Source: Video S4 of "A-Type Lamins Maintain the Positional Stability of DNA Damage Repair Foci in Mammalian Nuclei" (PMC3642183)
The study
The authors damage DNA in cultured human and mouse cells with lasers, ionising radiation or drugs, and use live imaging and biochemistry to examine how the nuclear scaffold protein lamin A behaves and what it does in the DNA damage response.

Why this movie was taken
It covers later times after damage; companion movies cover damage induction. Living human U2OS cells stably express GFP-lamin A (green, lamin A) and dsRed-53BP1TD (red, a domain of the repair factor 53BP1 used to mark sites of DNA damage). Damage was made beforehand with a pulsed 365 nm laser along a path through the nucleus. Single merged-colour panel; each frame is a maximum intensity projection of a confocal z-stack, taken at one-minute intervals starting 60 min after damage. The end time is unsure: the caption says 160 minutes of imaging, while the related figure gives 60–161 min after damage, which fits the roughly 101 distinct frames better. No clock or scale bar is visible in the frames seen.

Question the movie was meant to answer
At later times after laser damage, where are lamin A and the 53BP1 marker relative to each other, and does either distribution change?

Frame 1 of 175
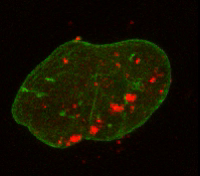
This is one living U2OS nucleus, about an hour after a laser broke its DNA. Lamin A polymerises into a meshwork under the inner nuclear membrane that stiffens the nucleus and tethers chromatin, while a smaller pool lies in the interior. From other work, 53BP1 gathers on modified chromatin around double-strand breaks, where it protects ends and favours end joining, so the dsRed-tagged domain reports persistent damage signalling rather than the breaks themselves. The experiment asks whether lamin A collects at these sites or perhaps holds them in place.

The damage response is already established: 53BP1 marker fills four large foci in an oblique row from the nuclear edge inward, probably the laser path, with smaller foci elsewhere that could be spontaneous or off-path damage. Dots outside the nucleus are probably dsRed aggregates, so not every small spot need be a break.

Lamin A remains mainly in a nearly continuous rim, with a dim signal across the nucleus that, in this projection, includes the lamina above and below. Its internal streaks and spots are probably envelope folds or invaginations. One patch abuts a large focus, but most lamin A structures lie apart from 53BP1, so lamin A shows no obvious accumulation along the path.

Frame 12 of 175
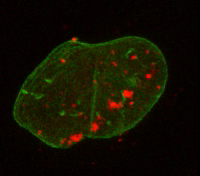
The 53BP1 foci hold their places in the chromatin over roughly six minutes, so damage signalling persists at the laser path. The four large foci keep their order and neighbours while the whole nucleus shifts, turns by a few degrees and deforms slightly. Their ragged outlines change only a little, as expected for local chromatin motion within a constrained domain. The focus next to the edge focus loses about 15% of its signal and the second about 10%, against about 4% for the diffuse nuclear marker, so slow release may be starting there. A small focus by the envelope near the row's outer end brightens and another small one fades. That is probably recruitment and loss, since the projection spans the imaged depth.

Lamin A is stable, and the patch beside the innermost large focus travels with it, suggesting both sit in the same chromatin-lamina neighbourhood, though not that one binds the other. The straight lamin A line across mid-nucleus grows longer and sharper as the nucleus narrows slightly and a shallow rim notch smooths out. That is probably an envelope fold deepening under cytoskeletal force rather than lamin recruitment to damage. The dots outside the nucleus rearrange independently, supporting their reading as cytoplasmic aggregates.

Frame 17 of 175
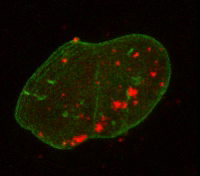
The damaged chromatin remains organised into the same four large 53BP1 foci over roughly three minutes, so repair signalling persists without spreading or clearing. The foci do change shape locally: the second one in from the innermost end now resolves into a larger and a smaller lobe, and the one at the nuclear edge lies flatter along the envelope. Such changes probably reflect chromatin subdomains shifting within one damaged region. They could also come from a slight tilt of the nucleus, so they are not evidence of repair or of a focus splitting.

The mid-nuclear lamin A line weakens by the last time point but keeps its course, and the small 53BP1 spot on it stays with it. This fits a shallow envelope fold relaxing as forces on the nucleus change, better than lamin A steadily assembling at damage. The lamin A patch still borders the innermost focus, while the other large foci gain no lamin A coat, so neighbourhood is preserved without new recruitment.

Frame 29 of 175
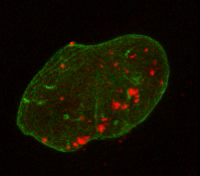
The nucleus is being gently reshaped over roughly seven minutes while the damage domains keep their places but begin to differ. It has now turned by about 7° since the start, and the row of foci and the interior lamin A structures have turned with it, so chromatin and lamina move as one body. The notched flank sinks slightly and the fine lamin A lines along it fan inward, while the mid-nuclear line keeps only its lower stretch. Cytoskeletal forces are probably redistributing slack in the lamina, although a slight tilt could contribute.

The second focus and the one next to the edge focus have each lost about a quarter of their 53BP1 signal since the start, whereas the diffuse nuclear marker is down only about 6% and the innermost and edge foci have barely changed. Release is therefore uneven rather than simple bleaching. Meanwhile a small focus appears well away from the row and the one by the envelope keeps brightening, so recruitment continues at other sites. The small 53BP1 spot on the mid-nuclear line fades as that stretch of the line disappears, so their association was not lasting. The innermost focus gains a short tail as a neighbouring small focus comes to lie against it, but its lamin A patch does not grow.

A lamin A spot away from the large foci stays a compact, filled dot. This fits a narrow tubular invagination seen end-on; such lamin-lined tubules are mostly vertical and long-lived in other cultured cells (PMC9243388).

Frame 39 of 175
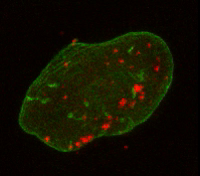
53BP1 signal falls at most of the damage row over roughly six minutes while the lamina keeps redistributing its slack. The second focus and the one next to the edge focus are now down to about 60% of their starting signal and the edge focus to about three quarters, whereas the innermost holds. The diffuse nuclear marker has lost only about 12%, so local release outpaces bleaching. It does not show completed repair.

The mid-nuclear lamin A line fades, returns faintly and is lost by the end. Meanwhile a compact lamin A spot nearby, faint since the start and nearly lost a few minutes ago, brightens in the same place. This fits a shallow fold flattening while a narrow, pre-existing invagination comes back into view.

The large 53BP1 foci keep their order but look more subdivided. The second focus in from the inner end has a clearer gap between its lobes, the smaller now dimmer, and the edge focus becomes a beaded row along the envelope. The innermost focus's tail separates slightly, suggesting contact rather than fusion. Chromatin subdomains are probably shifting. The lamin A patch still borders the innermost focus without spreading around it.

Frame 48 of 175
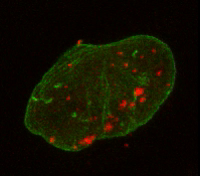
The lamina buckles across mid-nucleus again while the damage domains hold their order. Over roughly five minutes, a lamin A line returns as a short, faint stretch near the large 53BP1 focus next to the edge focus. It lengthens slowly, then within about the last minute reaches most of the way across the nucleus as paired or branching strands. A second, fainter line appears roughly parallel to it and passes through the compact mid-nuclear lamin A spot. The nucleus shortens slightly and its rim becomes finely scalloped on both flanks, so compression is probably throwing slack envelope into folds. Lamin A assembly at breaks would not be expected to cross so much chromatin without 53BP1 this quickly.

The compact lamin A spot dims somewhat as this new line runs through it, so a fixed invagination may be where that fold takes hold. The edge focus's beads draw back into a more continuous mass, which supports shifting subdomains over true splitting. The 53BP1 decline pauses in most of the row, continuing mainly at the focus next to the edge focus. The innermost focus's tail rounds into a separate neighbouring focus, while its lamin A patch stays on one side and does not grow.

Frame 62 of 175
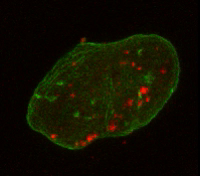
The lamina partly relaxes over roughly eight minutes while the damaged chromatin keeps its arrangement but goes on losing 53BP1. The mid-nuclear lamin A line is strongest in the first few minutes, shrinks to a short stretch near the rim, then returns faintly as two strands, and the scalloped rim smooths. This repeated cycle supports reversible envelope folding.

The second focus and the one next to the edge focus are now at a little over 40% of their starting signal and the edge focus at under 60%. The innermost focus, which had held until now, slips to about 90%, no more than the diffuse marker has lost. A small 53BP1 focus at the envelope nearest the innermost focus fades within about four minutes, and two others near that nuclear end dim or vanish. Several smaller sites are probably resolving, while the small envelope focus beyond the edge focus is at its brightest, so sites are at different stages.

Beside the innermost focus, a lamin A streak becomes clearer and spans the gap to the smaller lobe of the second focus, partly overlapping 53BP1 signal. Its slight presence at the start, and its one-sided shape, suggest an invagination running past damaged chromatin rather than a new coat, though local association cannot be excluded in a projection. The edge focus spreads into beads again, as before.

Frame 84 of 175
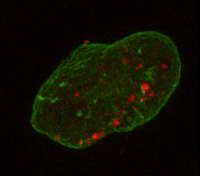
The nucleus becomes more waisted over roughly 13 minutes, losing about 4% of its width but none of its length, and the lamina moves its slack to new places. The notched flank indents more sharply, its fine lamin A lines turn wavier, and the opposite rim dips beside the edge focus. The mid-nuclear line fades, partly returns about halfway through and is then lost. As it goes, a new lamin A line runs from the compact mid-nuclear spot toward the rim near the edge focus, weakens and briefly returns, so that invagination probably anchors a fold. A short lamin A line running in from the rim, below the second focus, also becomes distinct. Cytoskeletal squeezing probably drives this reversible folding, with no matching rearrangement of 53BP1.

The lamin A streak near the innermost focus loses its lower stretch and ends as a short stub against that focus. This favours a changing invagination over a growing coat.

The four large foci persist in order, but the one next to the edge focus loses its hazy surroundings and looks more compact, at about 30% of its starting signal. The innermost slips to about 80%. A separate small focus at the envelope, beyond the edge focus, dims in the second half and stays dim, and the one among the flank folds disappears. The diffuse marker barely changes meanwhile, so local 53BP1 release is the likelier cause.

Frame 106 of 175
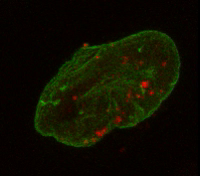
The lamina changes its folding pattern over roughly 13 minutes as the nucleus narrows by a further 4% at constant length, and it is now creased along its length. Faint lengthwise lamin A lines appear about four minutes in. A straight one sharpens late, then gives way within a few minutes to a broad arc reaching toward the innermost focus, with finer lines fanning out near the indented rim. Beside these creases, toward the nuclear end far from the innermost focus, the lamin A signal thins while the diffuse 53BP1 marker does not. The lamina there is probably stretched or drawn aside as slack gathers into the creases, although a change in the slope of the envelope could also thin it. Meanwhile the notched flank fills out and its wavy lines merge into fewer, longer ridges. Both compact interior lamin A spots weaken, one of them almost completely, so invaginations are probably shortening or tilting.

The 53BP1 row keeps its order, but every large focus loses signal while the diffuse marker holds level, so local release outweighs bleaching. The second focus's larger lobe becomes dim and loose, and even the innermost is down to about two thirds. The small envelope focus beyond the edge focus is nearly gone. A new small focus persists among the flank folds from mid-interval, so loss is not uniform. The lamin A stub at the innermost focus does not grow, and the new folds do not trace the damage row.

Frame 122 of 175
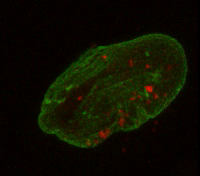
The lamina keeps shifting its folds over roughly nine minutes, while the 53BP1 domains stay in order but not at equal strength. The broad lengthwise arc separates within a few minutes into two lamin A creases, one running toward the innermost focus. The other sharpens, then fades by the end, and the first thins to a fine line. Beyond the creases, the lamin A-poor zone near the far nuclear end is now conspicuous, although the diffuse 53BP1 marker still fills it. So the lamina is unevenly spread, rather than the nuclear interior being emptied. The rim meanwhile pinches more deeply at that end, and kinks where the short lamin A fold meets it, so uneven squeezing probably still drives the buckling.

The lamin A stub beside the innermost focus becomes a clearer, slightly longer rod, then weakens again. It touches only one side of the focus, which fits an invagination better than a growing coat.

The innermost focus remains the brightest, though it too declines, to under 60% of its starting signal. Its small neighbour dims and the focus next to the edge focus becomes looser and weaker. The small focus among the flank folds persists. The diffuse marker falls more slowly, so partial 53BP1 release is likely, with bleaching contributing.

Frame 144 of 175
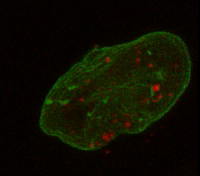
The lamina releases one set of folds and forms another over roughly 13 minutes, and the nucleus widens slightly, so it is partly relaxing. The pinch at the nuclear end farthest from the innermost focus relaxes early, the lamin A-poor zone there partly fills in, and the rim kink with its short lamin A fold smooths out by the end. The lengthwise crease almost disappears midway, then returns as one thin arc reaching toward the innermost focus. The two compact mid-nuclear lamin A spots that had weakened or vanished return in their former places. They are probably long-lived invaginations coming back into view rather than new ones. Uneven cytoskeletal load probably still drives this cycling.

The lamin A rod stays beside the innermost focus throughout, still on one side. That is a more durable pairing than the passing creases, so local tethering is possible, but there is no spreading coat.

The second focus breaks into faint dots, and the one next to the edge focus first tightens, then loosens with little net change. The edge focus also holds, while the innermost, still the brightest, falls to about half its starting signal. Any 53BP1 release is therefore uneven. The innermost focus's small neighbour remains visible, so its earlier dimming was not steady loss.

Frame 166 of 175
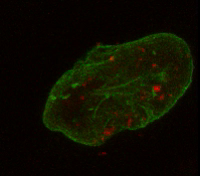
The envelope is buckling again over roughly 13 minutes as the nucleus narrows once more, and the pattern of folds suggests preferred bending sites in the lamina. The short lamin A fold that had smoothed out at the rim, below the second focus, returns about four minutes in, thickens and ends forked. Recurrence in the same place suggests a preferred hinge. The lengthwise crease broadens, fades, then sharpens into diverging strands late on, while the lamin A-poor zone beyond it deepens again. Thinning with narrowing, after the partial recovery on widening, suggests one mechanical change behind both. In the last few minutes, a curved lamin A line grows from one mid-nuclear spot. A line ran from this same spot about an hour earlier, so the invagination probably anchors recurrent folds. The notched flank also indents and gathers its ridges into a strand that ends at the small 53BP1 focus there, possibly by chance.

The innermost focus stays compact and is still the brightest, with its lamin A rod shorter but on the same side. The edge focus loosens and dims to about a quarter of its starting signal, and the second remains a faint haze. Damage signalling therefore persists unevenly, and the new folds mostly cross chromatin lacking large foci, arguing against lamin recruitment to breaks.

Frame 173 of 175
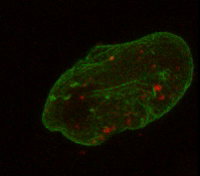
The lamina releases one of its newest folds within about four minutes, while the damage domains hold their order. The curved lamin A line running from a mid-nuclear spot fades patchily, is still traceable two minutes in and is gone by the end, but the spot remains as a compact dot. The spot is therefore more likely a longer-lived invagination from which folds spread than part of that fold. The lengthwise crease persists, and by the end one main arc toward the innermost focus stands out as its lower strand fades. The rim fold below the second focus persists, consistent with a preferred hinge.

The innermost 53BP1 focus is the brightest left, at about 40% of its starting signal, with the lamin A rod still along one side. The edge focus rounds up, then returns to a beaded form, and its inner neighbour is only a faint remnant. Near the end of the recording, damage signalling persists unevenly. Lamin A has formed no visible coat on the foci, though one local contact has lasted through repeated buckling, leaving tethering there possible but unproven.

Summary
Lamin A forms a stiff, tethering meshwork beneath the nuclear envelope, while the 53BP1 marker reports damage signalling on chromatin around breaks. At 60 min after damage, four large 53BP1 foci already lay in a row, probably along the laser path. Their order lasted to about 160 min, and the spacing of the foci measured changed by only about 10% or less on most of the row, as the nucleus shifted, turned by about 8° and narrowed by 11% at constant length. The foci changed shape and separated into lobes, probably as chromatin subdomains moved. All of them lost signal, unevenly. The second focus and the one next to the edge focus had lost about a quarter by 76 min and 90% by the end, the edge focus nearly 80%, and the innermost about 60%, most of it after 95 min. The diffuse nuclear marker fell by only about a third. A few small foci appeared or brightened meanwhile.

Lamin A stayed mainly at the rim. A line across mid-nucleus came and went until about 103 min, then lengthwise creases, rim folds and flank ridges appeared and shifted, beside a zone where lamin A thinned but the diffuse marker did not. These are probably envelope buckles driven by cytoskeletal force, although no cytoskeleton was labelled. One lamin A structure stayed on one side of the innermost focus throughout.

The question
The movie answers partly. Lamin A and the 53BP1 marker are mostly separate: lamin A lines the envelope, while most foci lie away from interior lamin A structures (frames 1, 62, 173). The exceptions are the edge focus along the rim and the innermost focus beside its lamin A patch or rod (frames 1, 62, 122, 173). Lamin A folds change, but no coat or general accumulation forms at damage. In the companion induction movie, a measured laser focus likewise has the same lamin A signal inside as just outside it while it grows. The 53BP1 row keeps its arrangement while individual foci dim at different rates (frames 29, 62, 122, 173). Steady spacing along the row is expected partly because the nucleus kept its length. Projection cannot establish contact in depth, and weak nucleoplasmic enrichment could be missed. One nucleus, without lamin A depletion or an undamaged control, cannot show that lamin A holds foci in place.

In other cells, 53BP1 binds lamins A/C through its Tudor domain and lets go after DNA damage (PMC4364828). If the TD in the marker's name means that domain, as is likely, its absence from the rim fits that release, but the movie does not test it.

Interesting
First, the envelope has at least two kinds of fold. Mid-nuclear lines vanish within minutes, while the streaks at the nuclear end far from the innermost focus last throughout. Two compact lamin A spots, present at the start, fade around 115–130 min and return in the same places, and lines repeatedly run from one of them. Long-lived structures may be true invaginations, which are stable through interphase in other cells (PMC9243388), and transient ones buckles that start from them. I am fairly confident of the difference in lifetime, less so of the cause. Actin or microtubule disruption, membrane labelling and full z-stacks would test it.

Second, neighbouring damage sites lose 53BP1 signal at different rates. This could reflect chromatin context or local damage dose; complex breaks are repaired slowly in irradiated U2OS cells (PMC5855741). Bleaching contributes, but the diffuse marker's one-third loss cannot explain a 90% loss. In the companion movie the measured focus kept growing and stayed bright while its diffuse marker also fell by about a third. The innermost focus was too bright to measure fully at first, so its loss is underestimated. Volume measurements with unlasered controls, plus γH2AX and heterochromatin markers, would help.

Third, the brightest surviving focus keeps a lamin A rod beside it, at an almost unchanged offset for 100 min. An invagination might tether that chromatin or slow repair there, but with one case chance is quite possible. Comparing focus mobility and lifetime beside and away from invaginations, with and without lamin A depletion, would test this.

